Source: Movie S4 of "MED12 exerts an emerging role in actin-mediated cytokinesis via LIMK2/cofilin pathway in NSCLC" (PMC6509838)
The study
MED12 is part of Mediator, a complex that regulates transcription. The authors remove MED12 from human lung adenocarcinoma cells with CRISPR-Cas9, put it back in some clones, and examine growth, cell division and the actin cytoskeleton.

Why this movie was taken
To follow filamentous actin over time in living cells without MED12. The cells are PC9 knockout clone KO1 (guide RNA targeting exon 2), stably expressing LifeAct-TagGFP2, which labels F-actin (green). There is no separate nuclear or membrane marker. The companion Movie S3 shows MED12 wild-type cells with the same reporter. This file is a single green-channel panel of about 300 frames. The methods give one image every 5 min with a 40x dry lens for live imaging, but no clock or scale bar is visible in the two frames checked, so total duration and scale are not confirmed.

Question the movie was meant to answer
How is F-actin arranged in cells lacking MED12, and how do its distribution and the shape of the cells behave over time, including when cells divide?

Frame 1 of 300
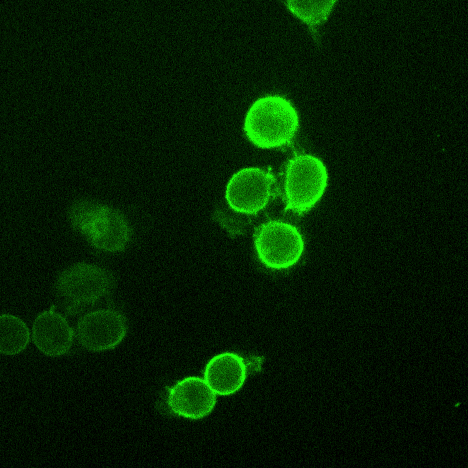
These human lung adenocarcinoma cells build their shape from a thin actin cortex under the membrane, where myosin II generates tension, and from branched or bundled actin that pushes out protrusions. An adherent epithelial cell normally spreads when protrusion and adhesion overcome cortical tension, then rounds up for mitosis and splits with an actomyosin ring. MED12 works in the nucleus, within Mediator, so its loss would probably reach actin indirectly, through altered gene expression. The movie asks how F-actin and cell shape behave without it.

At the start, most knockout cells hold their F-actin in a smooth cortical ring around a nearly spherical body, with few internal bundles resolved; LifeAct also binds monomeric actin, which may explain part of the cytoplasmic haze. Protrusion persists locally: small ruffles or spikes project between cells of the central cluster, and a patch extends from one cell of the touching pair. Two dimmer cells look more diffuse, probably flatter or cut at another level, while brightness differences between cells may simply reflect reporter expression.

So many round cells are unlikely to all be mitotic; weak spreading, recent plating or an optical section above the substrate could explain them. The touching pair could be recent daughters, but no division has been seen yet.

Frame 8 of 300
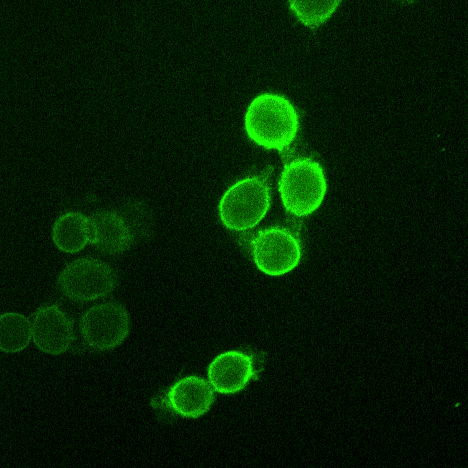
The knockout cells keep their tense, rounded cortex while remodelling F-actin at their edges. In the central cluster, ruffled patches form and withdraw around the lower cell, whereas its left neighbour becomes oval and shifts outward, keeping a ragged process toward the cluster. Adhesion and local, probably Arp2/3-driven, protrusion therefore still work, but they do not flatten the cell bodies.

The touching pair keeps F-actin-rich patches at opposite ends, and its contact narrows. This fits daughters crawling apart after division, but contact-induced repulsion would look similar.

One dim cell first contains a small F-actin ring; soon afterwards a full-sized round profile lies beside it, with the small ring near their junction. Division is possible, but no rounding or furrow is visible, so an overlapping cell or large bleb entering the optical section remains plausible. The other dim cell now shows a cortical ring too, so optical level or rounding, rather than missing cortical actin, may explain its earlier haze.

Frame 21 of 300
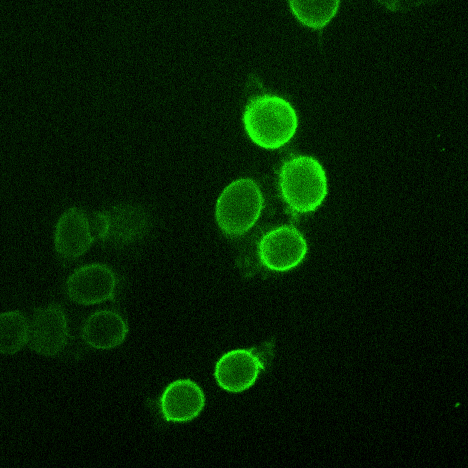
The touching knockout cells pull apart and keep moving in opposite directions, each with its F-actin protrusion at the end facing away from the other. The contact opens early and the gap then widens; the upper partner keeps a broad ruffled fan while the lower one's patch shrinks. Front protrusion with rear contraction would explain this, so polarity and traction persist without MED12. No F-actin bridge spans the gap, but late midbodies can lack obvious F-actin, so sister origin stays open.

In the cluster, protrusion sites switch rather than persist. The uppermost cell's link to its neighbour weakens as it extends a new patch on its opposite side, and the lowest cell moves its ruffle from its outer side to the side facing the oval cell, whose ragged process has gone. The hazy patches probably lie on the substrate below the optical section, so the round rings may overstate how poorly these cells spread.

In the dim pair, one cell elongates and its neighbour blurs, without a furrow; division remains unsupported.

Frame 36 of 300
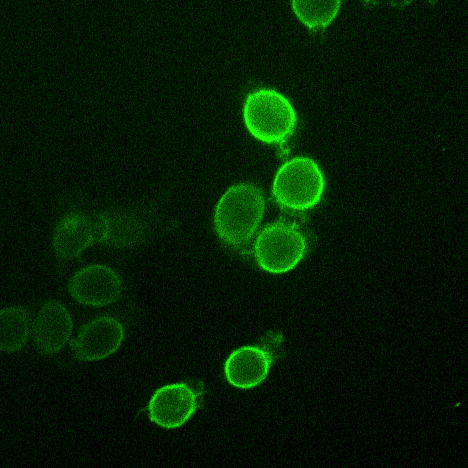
The knockout cells differ in how long they hold polarity. The upper partner of the separated pair keeps its ruffled F-actin fan at one end while its body advances that way, as expected if front assembly and rear contraction stay coupled. The lower partner loses its small patch and stays nearly smooth for most of the interval, then raises a ruffle facing its former partner and a thin spike opposite. Its front has therefore not been stably maintained; competing protrusions probably share the same actin and Rac activity.

In the cluster, the uppermost cell's outer patch withdraws and an F-actin-rich link to its neighbour reappears, fading and strengthening before forming a knot. The lowest cell's ruffles move repeatedly around its margin while the gap to the oval cell nearly closes. Such contacts look exploratory rather than like mature junctions, though no junction marker is present.

One lower dim cell elongates and protrudes toward its neighbour. No furrow appears, so none of these shape changes indicates division.

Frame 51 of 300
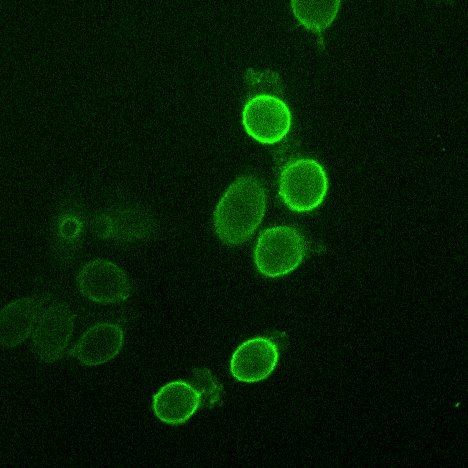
The separated knockout cells re-polarize as their separation slows and then stops. Their bodies still drift apart until about frame 45, then hold a steady distance. The upper partner's fan condenses into an F-actin-rich knot at its base, a small protrusion briefly appears at the rear, and the cell becomes a smooth oval before a small patch returns at its original front. Its former partner builds and keeps a ruffled fan facing it, and its body turns that way only after the fan is established. Lasting mutual repulsion is therefore unlikely, and front position seems labile, probably through competition for active Rac and actin.

In the cluster, the uppermost cell loses its knotted link and extends a ruffled patch on the opposite side, while the lowest cell's ruffle moves around its margin.

In the upper dim pair, one cell's full-sized profile fades, leaving a small F-actin ring like its neighbour's. Flattening below the optical section, with a bleb or raised cap still crossing it, would fit; an actin-coated vacuole is another possibility. The earlier full-sized profile is thus weak evidence for division, and no furrow is visible now.

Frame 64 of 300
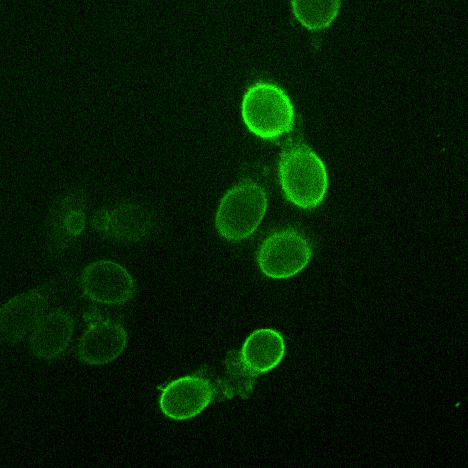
The knockout cells show that protrusion can reverse before the body does. In the separated pair, the upper partner withdraws the patch at its original front, stays nearly smooth for a while, then builds a ruffled lobe on the side facing its former partner. Its body nonetheless keeps drifting away from that lobe, so the new protrusion is probably not yet gripping well enough to redirect it. The lower partner's facing fan shrinks while a spike projects opposite, then rebuilds, and the two ruffled zones nearly meet. Repeated approach argues further against lasting repulsion.

In the cluster, the uppermost cell's outer patch disappears as its body advances that way, and its ruffled link to the neighbour below returns as that neighbour elongates toward it. The lowest cell similarly shifts outward as its ruffle is lost, consistent with rear contraction or absorption of the front.

The small F-actin rings in the upper dim pair persist within or beside broad haze, favouring raised caps, blebs or vacuoles. No furrow appears.

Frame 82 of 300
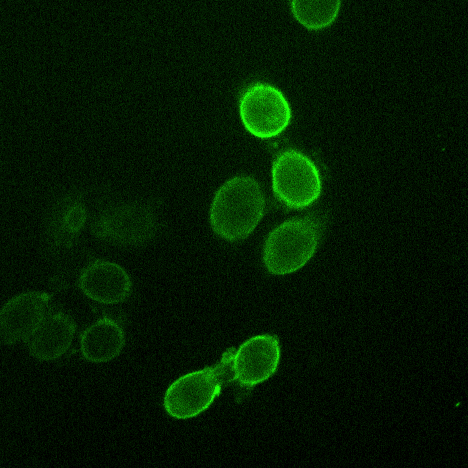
The knockout cells now couple protrusion to body movement. In the separated pair, both bodies close in on each other through the ruffled zone between them: the lower partner tapers toward it and its leading tip condenses into F-actin-rich strands, then a knot, while the upper partner advances and becomes oval. The upper cell's delayed turn fits a new front needing time to gain traction or redirect rear contraction. Tension across a shared contact could also draw the pair together, but overlapping ruffles hide whether they are attached.

The lowest cluster cell shows the same order: a small ruffle on its outer side broadens into a hazy fan, then the body elongates and shifts that way. Its cortex looks softer there, probably because that side slopes toward the substrate. The uppermost cell's link dwindles again as its neighbour rounds and ruffles toward the lowest cell, so contacts remain transient.

In the upper dim pair, one small ring fades into haze while the other narrows to an oval, favouring a changeable cap or bleb over a stable vacuole. No cell divides.

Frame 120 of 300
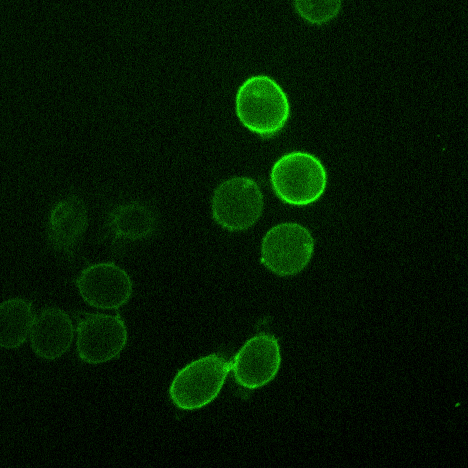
Two knockout cells in the central cluster round up abruptly, probably entering mitosis. The lowest cell loses its fan and becomes nearly circular within about four frames, and the oval cell does the same several frames later. In each, F-actin at the rim falls in the same step from about 1.9 to 1.4 times the interior level, leaving small cortical spots or spikes. A joint, stepwise change in shape and cortex fits a cell-cycle switch better than gradual loss of traction, although greater cell height could also lower the contrast and no furrow appears.

Their two brighter neighbours differ. The uppermost cell briefly pushes an F-actin-rich lobe toward its neighbour, withdraws it and stays slightly oval, while that neighbour rounds but keeps a strong cortex. Rounding alone is therefore not a sign of mitosis here.

The previously separated pair meets through overlapping ruffles, presses close, then the contact narrows to an F-actin-rich neck as the upper partner ruffles on its outer side. The neck resembles late cytokinesis, but here it forms between two already separate cells, so adhesion under tension is likelier.

In the upper dim pair, the right cell regains a broad cortical ring and the left one's outline sharpens, consistent with their bodies rising into the optical section.

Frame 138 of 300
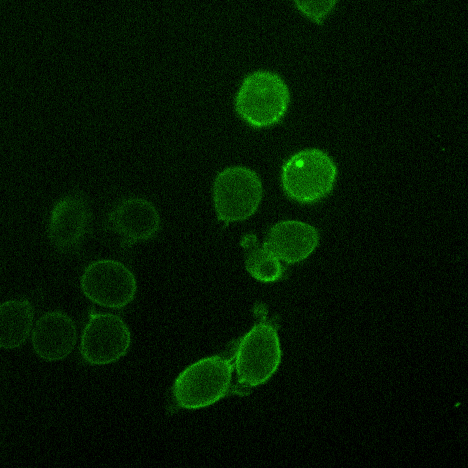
The lowest cluster cell now divides, the first clear cytokinesis here. It has been round for about 23 frames, then shrinks in profile and throws out blebs on opposite sides, and within two or three frames an F-actin-marked cleft separates two bodies that remain touching, one much smaller. In other human cells, the anaphase cortex loses actomyosin at the poles while a contractile belt builds at the equator (PMC8490981); blebs would form where that softened cortex yields to pressure. MED12 loss does not block cleavage here. The size difference could mean unequal division or daughters cut at different heights. The smaller body keeps changing shape and ends with an F-actin ring inside and a bleb-like neighbour, suggesting an unstable cortex. The cleavage confirms that this cell's stepwise rounding with weakened cortical contrast was mitotic.

The two brighter cluster cells, in sequence, make the same step: rim F-actin drops by about a third within a few frames, while the interior rises only slightly. With the oval cell still round as well, three more cells are probably in mitosis, though changed cell height could contribute. One of them gains a persistent internal F-actin focus of unknown identity.

The crawling pair's F-actin neck weakens, then ruffles reconnect them, supporting adhesion over cytokinesis there.

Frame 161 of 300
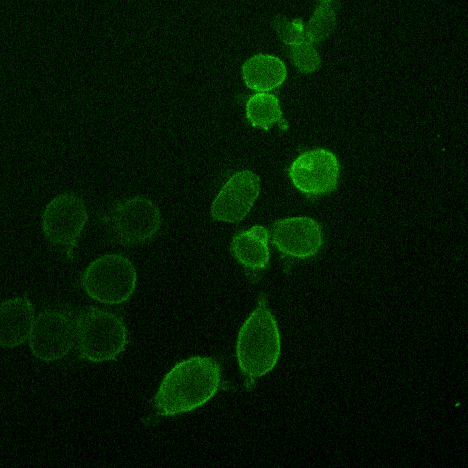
The uppermost cluster cell completes a second clear cleavage, confirming that its long rounding with weak cortical contrast was mitotic. It stays nearly circular for about 36 frames, elongates, then pinches into two similar-sized bodies meeting at an F-actin-rich cleft within about three frames. Blebs project from one daughter's outer pole, as expected where cortex yields to pressure from the contracting ring. Abscission cannot be judged.

At almost the same time the oval cell, round since before frame 120, narrows abruptly, throws out blebs and smooths into a smaller, elongated profile with faint haze beside it. This is the sequence of the other dividers, so it is probably cleaving along an axis tilted out of the optical section, with its second daughter out of focus.

The cell with the internal focus is still round and diffuse. Its focus loosens into a small hollow structure and its outline begins to indent, but it has not cleaved.

The first divider's smaller daughter keeps reshaping around its F-actin ring, yet ends closer to its sister in size, so the earlier size difference probably partly reflected optical level.

The cell at the field edge also shrinks and blebs, then gives way to lobes and three bodies around an F-actin focus. Division is likely; tripolar cleavage, large blebs or arriving neighbours remain open.

The crawling pair separates, one partner fanning outward and the other tapering, so their adhesion was reversible.

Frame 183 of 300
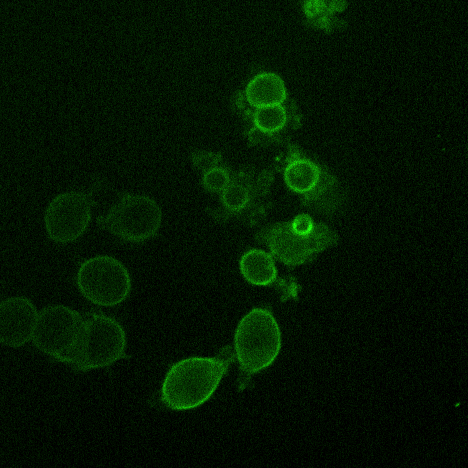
The cell with the internal focus now divides too, again probably along a tilted axis. It throws out blebs for two or three frames, shrinks to a clearly smaller profile that re-rounds, and later a haze gathers beside it, as expected if its second daughter lies out of the optical section. The oval cell's hidden daughter shows the same thing more clearly: haze beside it resolves into a second body, and both become small rings amid ruffles. All four cluster cells have therefore probably divided, although only two furrows were resolved.

The daughters are re-spreading after mitosis: as cells re-adhere and their tension falls, actin-rich protrusions spread over the substrate. The uppermost cell's daughters stay touching, lose their blebs and sharpen their cortices, then gain ruffled patches around shrinking rings. The first divider's larger daughter goes further, ending as a broad hazy sheet bearing one small, strong F-actin ring. Because neighbouring dim cells keep full-sized rings, focus drift is unlikely; this favours raised caps or blebs above flattened cells, though a vacuole remains possible for the smallest ring.

The crawling pair reconnects through thin F-actin strands, which give way to a ruffled link. The edge group's origin remains unresolved as it leaves and returns as lobed ruffles.

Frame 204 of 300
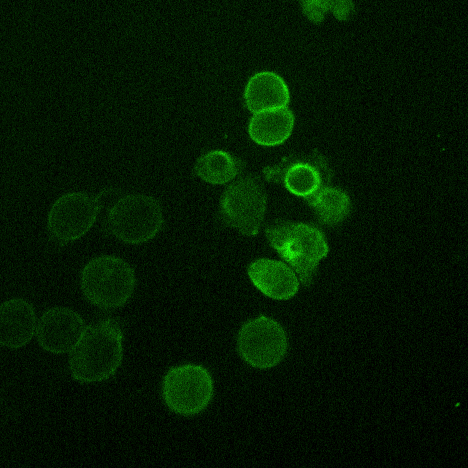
The crawling pair gives up migration and rounds, probably entering mitosis: the lower partner retracts its spiked contact and becomes circular first, then the upper one loses its tail and follows about seven frames later. Both end isolated, with weaker cortical contrast and slightly more internal signal, the state that preceded every cleavage in the cluster. Sister cells often keep similar cell-cycle timing, so this near-synchrony supports the sister origin left open earlier, although neither has cleaved. One of the dim cells near them makes the same step to a circular, diffuse profile late in the interval.

In the cluster, re-spreading proves reversible. The uppermost daughters lose their surrounding ruffles and regain fuller bodies pressed along a flattened contact, consistent with retraction or bodies rising into the optical section. The first divider's larger daughter opens its ring into a bulge continuous with its body, re-forms the ring, then condenses it into an F-actin focus; a bleb retracting under a rebuilt cortex fits better than a stable vacuole.

Beside the cell with the former internal focus, the haze sharpens into a distinct round body, probably its second daughter rising into the optical section. This strengthens the case for a tilted division there.

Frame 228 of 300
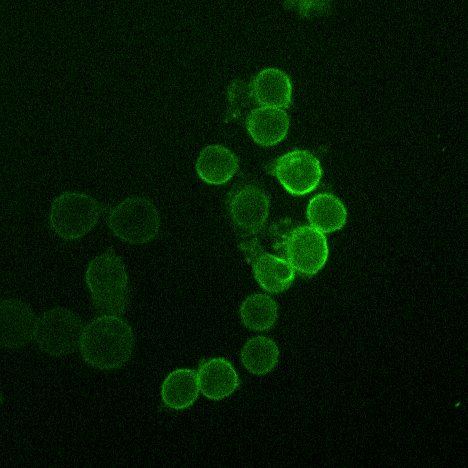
Both former crawling partners now complete mitosis, confirming that their rounding with diffuse F-actin was mitotic. The lower cleaves first, 17 frames after rounding, throwing a bleb from one daughter's outer pole; the other stays round for 19 frames, elongates, then splits about nine frames after its partner. Each yields two similar-sized bodies whose cortical rings regain contrast, suggesting that F-actin returns to the cortex after cleavage, though changed cell height could contribute. The close timing strengthens, but does not prove, the pair's sister origin. One daughter pair opens a gap; the other stays in contact.

A dim cell that rounded earlier now elongates and forms a shoulder between a sharper part and a fainter one, so it is probably cleaving with its daughters at different heights. The dim cell beside it rounds and loses cortical contrast just before the interval ends.

In the cluster, spread cells retract into full rounded bodies. The right-hand cell's small ring shrinks amid ruffles before a full-sized, strongly outlined body replaces it, favouring a changing cap over a stable vacuole. The first divider's larger daughter absorbs its focus and rounds too. Probably adhesion yields to cortical tension; sharp cortices and recent division argue against mitosis. Patchy ruffles then reappear beside several daughters, so protrusive capacity persists.

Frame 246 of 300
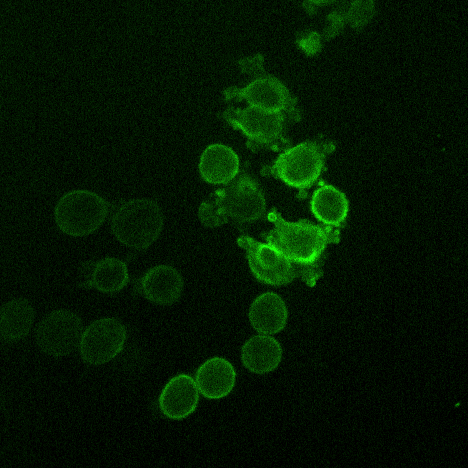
The older cluster daughters resume spreading, and the newly divided ones mostly stay round, as expected if adhesion and Rac-driven actin assembly take time to recover after mitosis. The uppermost sisters spread lobed ruffles around their margins without losing contact; the right-hand cell protrudes on several sides, and the dim central cell trades its cortical ring for haze and lobes. These many-sided protrusions look exploratory, without one stable front. Among the recent daughters, the gapped pair touches again, and the lowest cell ruffles briefly before becoming smooth.

In the lower cluster pair, a curved F-actin pocket at the contact closes into a ring that enlarges within one cell. Its interior appears dimmer than the cytoplasm, favouring a fluid-filled infolding or vacuole here over the raised cap I proposed for other rings, though a neighbour's lobe pressing in remains possible.

Division spreads through the dim group. The elongated dim cell becomes a smaller round body, and its fainter half swings out beside it and rises into the optical section as a second one, completing a tilted cleavage. Its neighbour, round for about 15 frames, then narrows abruptly with short spikes and blebs, leaving a smaller body with faint haze alongside; this is probably the same kind of division.

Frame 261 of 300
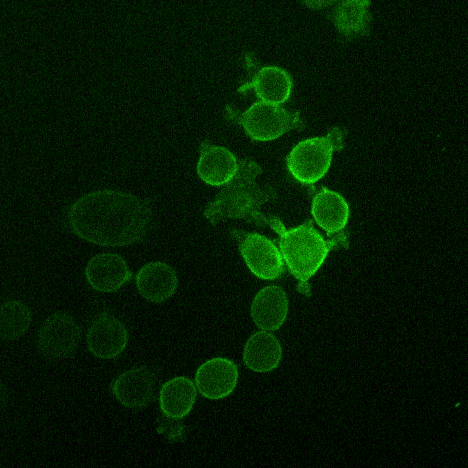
Two cells of the upper dim pair apparently become one, the most striking change here. They press together, form a waisted profile and lose the waist within about five frames, then share one large oval F-actin outline that persists, with no clear cortex between them. The outlined area is almost unchanged across the merger, so coalescence is likelier than one cell sliding over the other. A thin F-actin strand, at times with a bright dot, had repeatedly linked them since about frame 134. This favours sisters joined by an unsevered bridge whose cytokinesis fails late, giving a binucleate cell; an adhesive strand followed by fusion of unrelated cells would look similar. Their birth was not seen, and nuclei and membrane are unlabelled.

Beside the dim cell that narrowed earlier, the faint haze sharpens into a second round body, as expected for its out-of-focus daughter.

In the lower cluster pair, the internal F-actin ring narrows to a focus and disappears, so that pocket was transient. Its neighbour becomes angular, with ruffles at several corners. The uppermost sisters round up again, keeping narrow processes, while the central cell stays a ruffled sheet. The lowest recent daughter begins ruffling away from its sister, as expected when adhesion recovers after mitosis.

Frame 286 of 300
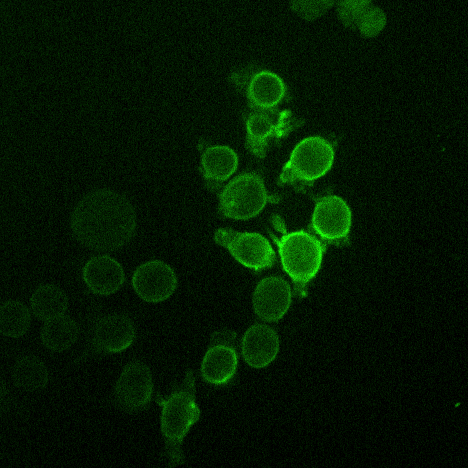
The large cell formed by apparent coalescence rounds from an oval into a near-circle while its cortical F-actin fades into diffuse signal, the state that preceded cleavage in the other cells here. It is clearly wider than the single cells that rounded before it, as expected if it holds the contents of two. Nearby cells keep sharp rings, so focus drift is unlikely. Mitotic entry is plausible, and division after failed cytokinesis or fusion could be multipolar, but height change remains possible and no furrow appears.

Other dim cells keep multiplying. One in the row at the field edge is replaced by a smaller body as a faint second one rises into focus below it, and another body emerges beside its neighbour; tilted divisions probably explain both, though neither furrow is resolved.

Two cluster cells trade states. The lower of the uppermost sisters flattens within a few frames into ruffles around a small ring, its brightest ruffles later shifting sides. The central sheet gathers into a full body with a cortical rim. Adhesion and cortical tension are probably nearly balanced, so small changes tip cells either way.

The lowest recent daughter leaves its sister, elongating with a process at each end and a strong F-actin patch on one flank, so post-mitotic motility recovers. In the lower cluster pair, F-actin spikes fill the contact before it opens, as one partner tapers outward.

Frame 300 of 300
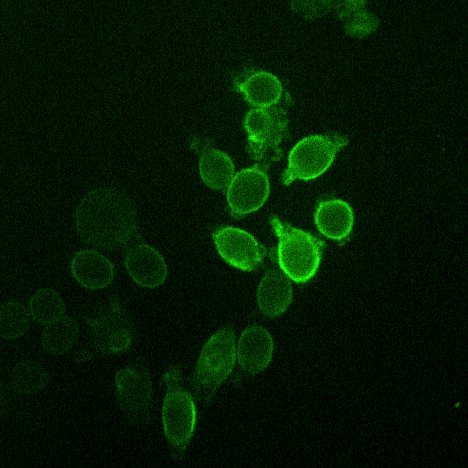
The knockout cells keep switching between rounded and spread states to the end. The recent daughter in the lower group gives up its sharp cortical ring over several frames, becoming an elongated, hazier body with a small F-actin ring inside, while a dim cell flattens around a similar ring. The central cell does the reverse: its internal patch disappears and its cortex sharpens. Neighbours moving oppositely argues against focus drift and fits locally shifting adhesion and tension.

Polarity is equally labile. The right-hand cell keeps protrusions at opposite ends and stretches between them, probably through competing traction; the tapered cell absorbs its outer process and becomes oval, and the lowest daughter smooths as its flank patch spreads into a cortical band.

The large coalesced cell stays round and diffuse without a furrow, so mitosis remains unproven; earlier dividers also stayed round for a long time before cleaving. MED12-deficient cells can therefore protrude, crawl and cleave, but whether their rounded, unstable shapes reflect MED12 loss requires the wild-type comparison.

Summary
These MED12-knockout cells appear to set their shape by balancing cortical tension against adhesion and actin-driven protrusion. At frame 1, most hold F-actin in a smooth cortical ring around a rounded body, with ruffles only locally. Through frame 82 ruffles form, withdraw and switch sides; the lower pair separates, re-polarizes and meets again, so crawling works but fronts are short-lived. From frame 104 division dominates: cells round abruptly, lose cortical contrast, stay round, then bleb and cleave within a few frames. All four cluster cells divide between frames 126 and 165, two of them probably along tilted axes; both crawling partners divide at about 208 and 217, and several dim cells from 228 on. Daughters variably re-spread, retract and crawl through frame 300. Two dim cells linked by a thin strand coalesce at frames 249–253, and the product rounds by about 284 without cleaving. If frames are 5 min apart, the movie lasts about 25 h; the interval is unconfirmed.

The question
The movie answers this partly. In this clone, F-actin lies mainly in a cortical ring, with patchy ruffles and spikes and few resolved internal bundles (frames 1, 51, 300). Shape is labile: cells alternate between round, tapered and spread forms (183–204, 261–300). Around division, cells become circular as the rim-to-interior ratio steps down from about 2 to 1.4, cleave into usually similar-sized daughters, and later regain sharp rings. MED12 loss therefore does not prevent cleavage. The wild-type companion (Movie S3) also shows rounded outlines and similarly low rim contrast in mitosis (about 1.4–1.6), so neither feature alone marks the knockout. Large ruffles are less evident there, but it follows few cells and focus differs. One optical section misses basal stress fibres and exaggerates roundness: in brightfield (Movie S2) the same clone has thin, spread edges. LifeAct-TagGFP2 can itself alter actin and cell shape when strongly expressed (PMC6397297).

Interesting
1. Two dim cells merge into one outline (249–253) with almost no change in total area, after a thin F-actin strand had repeatedly linked them since about frame 134. Late cytokinesis failure of sisters is the likelier cause, giving a binucleate cell; fusion remains possible. Confidence in coalescence is fairly high, in its cause moderate. Membrane and histone reporters, lineage tracking and z-stacks would test it.

2. Cells stay round for long before cleaving: 15–47 frames in eight tracked knockout cells, against 6–7 in two wild-type sisters of Movie S3, whereas cleavage takes only a few frames in both. At 5 min per frame this is about 1.3–3.9 h against half an hour. MED12 loss may delay mitotic progression, but phototoxicity, clone effects or a different frame interval could also explain it, and the wild-type sample is tiny. Histone-labelled timing in wild-type, knockout and rescued cells would test it.

3. Small F-actin rings appear inside cells or amid haze (51, 183, 300), often in re-spreading daughters. Most are probably raised caps or blebs of flattened cells; the pocket near frame 246 may be an infolding or vacuole. Confidence is low to moderate. Three-dimensional imaging with a membrane dye and fluid-phase dextran would separate these.

